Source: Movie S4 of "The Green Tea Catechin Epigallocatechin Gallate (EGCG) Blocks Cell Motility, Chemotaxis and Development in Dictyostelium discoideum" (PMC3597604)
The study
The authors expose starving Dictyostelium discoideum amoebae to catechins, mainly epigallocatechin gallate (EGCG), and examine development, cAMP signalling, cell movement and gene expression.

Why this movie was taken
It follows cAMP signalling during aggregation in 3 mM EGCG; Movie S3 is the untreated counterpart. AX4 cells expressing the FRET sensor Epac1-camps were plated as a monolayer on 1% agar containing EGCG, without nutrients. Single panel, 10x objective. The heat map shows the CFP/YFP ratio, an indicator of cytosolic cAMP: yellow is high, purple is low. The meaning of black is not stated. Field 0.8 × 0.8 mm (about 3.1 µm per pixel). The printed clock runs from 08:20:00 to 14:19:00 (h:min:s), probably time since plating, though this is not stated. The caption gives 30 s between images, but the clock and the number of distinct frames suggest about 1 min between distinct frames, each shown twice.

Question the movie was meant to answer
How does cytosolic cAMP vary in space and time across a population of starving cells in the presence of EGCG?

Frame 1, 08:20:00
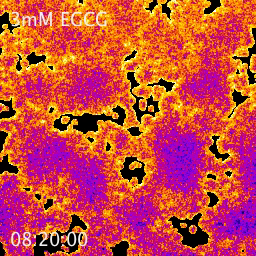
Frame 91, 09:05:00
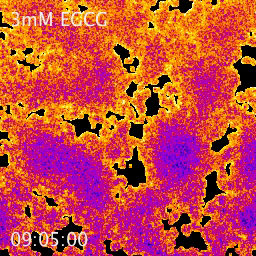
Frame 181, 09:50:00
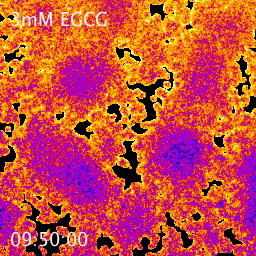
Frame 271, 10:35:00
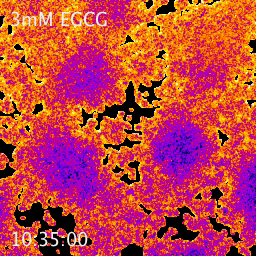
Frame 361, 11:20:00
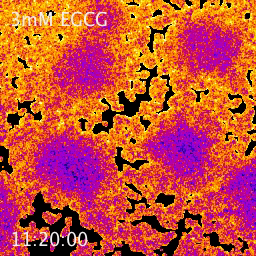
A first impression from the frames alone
Signalling patches are lost one by one while the sheet is still joined. The early sheet holds more low-ratio patches than the final groups. The patch between the lower-left and right-hand groups is visible at 08:20 to about 10:02 and indistinct from 10:23. The top-edge patch persists to about 11:04, joins the upper-left group as a tail at 11:20 to 11:34 and is gone by 11:45. The nearer upper-right focus also fades. This happens before the sheet breaks up, so the number of final groups may be set by competition between oscillators and not by cells physically arriving. In excitable systems faster pacemakers normally capture slower ones; whether the lost patches were slower is not known here. Cell redistribution without large gaps could also remove a patch.

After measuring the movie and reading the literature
Early pulsing patches merge rather than fall silent
In one sheet of starving amoebae on a green-tea catechin, two of the three patches that seemed to be lost were still pulsing as they joined a neighbouring patch, and the third faded with no detectable rhythm.

The test that would show cells moving, total CFP plus YFP, cannot be run because only the ratio is supplied. Texture tracking was uninformative. What follows concerns the signal pattern, in one field, for three patches.

The first reader saw low-ratio patches vanish from a joined sheet and suggested that stronger oscillators silence weaker ones. The fall in number is real and occurs while gaps cover 6-12% of the field. Two of the three patches, however, merge with a neighbour, and one fades in place.

The nearer upper-right focus pulses at the same period as its partner (4.80 and 4.81 min). Their minima approach and become one at about 10:20, and the barrier between them disappears. Trough depth passes from one half to the other with little change in total. A first budget using mean ratio did fall during the merger; larger pulses raise the mean, but this result counts against a simple transfer.

The top-edge patch keeps pulsing and shifts inwards. By 11:30 no barrier separates it from the upper-left group, while a control barrier stays high. A fixed straight axis missed this, and the patch is cut by the field edge. Its phase suggests a longer period (5.18 against 4.89 min) and more than one cycle of slip before joining, although peak counts do not resolve the difference. It is the only candidate slower loser, and it was not entrained first.

The lower patch fades between about 09:50 and 10:20. Its spectral peak lies within the range of 161 background spots, and an injected rhythm of amplitude 5 would have been detected. This nearly meets the reader's own refutation, 'never oscillated'; a very weak rhythm remains possible.

Capture by faster pacemakers is therefore not supported in any of the three cases, although the locked upper-right pair allows some guidance by the leading focus. Coalescence of cell-dense foci is the best reading, supported by Figure 5A, where low-ratio patches lie over mound-like areas.

Untreated cells also go from many patches to few, 23 to 3, during break-up, so the decline itself is not specific to EGCG. The EGCG dark-field counts rise, which does not support loss but cannot resolve early foci.

The source paper already states continuous competition between short-lived centres. Entrainment of territories (PMC10027319) and fusion of mounds (PMC3783435) are known. What is left is a small case: two tracked mergers, without replicate.

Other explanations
(a) Oscillator competition, losers captured and silenced: about 10-15% as the main cause. For: the top patch is perhaps slower (5.18 vs 4.89 min); the far focus leads the near one by about 0.6-0.8 min at 09:50-10:35 and they are locked at 0.93-0.96 from 10:05. Against: that pair has equal periods and similar amplitude; the top patch was not locked before contact; the lower patch has no detectable rhythm. A perturbation that would test competition is not in this movie. Competition could still guide the movement.
(b) Redistribution of the signal without cell movement, for example a pacemaker shifting through stationary cells: about 15-20%. Not excluded, since no cell count or total fluorescence exists.
(c) Palette, bleaching or focus change: about 10%. Global mean index is stable at 119-132 to 12:00, and other groups persist.
(d) Field edge or printed caption creating the top merger: about 10%. The glyphs only were masked in checks, but part of the patch is off field.

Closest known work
All opened at matched passages only, except the source, of which most was read.
PMC3597604 (source): nearest. Same: unstable, competing centres under EGCG. Left as new: two tracked mergers of pulsing foci and one fading patch with no detectable rhythm.
PMC10027319: imposed faster centres entrain neighbouring territories, with conglomerates of several aggregates. Same: centres combine. Differs: imposed frequency, no EGCG; here the upper-right pair has equal periods.
PMC3783435: mobile mounds of a dhkD mutant fuse in about half of collisions. Same: groups fuse. Differs: later, motile mounds; no cAMP readout in what was read.
PMC6408547: model with centres in denser areas and density-dependent frequency. Differs: simulation.
PMC4643012: review mentioning target-spiral competition.
Not opened: PMC6478855, PMC2699541. Lee, Cox and Goldstein 1996 seen only as a citation.

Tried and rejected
Texture displacement tracking: mostly zero shift at 5 min and correlation of 0.2 or less from 10 min on. The planned synthetic-shift control was not actually run, so it is discarded. Mean-ratio depth budget: falls during the upper-right merger, superseded by the trough measure but reported. Straight-axis profile for the top patch: did not show the merger; free-path saddle did. Peak counting: too coarse at 1 min sampling. S2 spot counts: cannot test early loss. The first S3 run returned nothing and was rerun. The axis script in a check stopped with an error after the upper-right axis; the other two axes were rerun in a check.

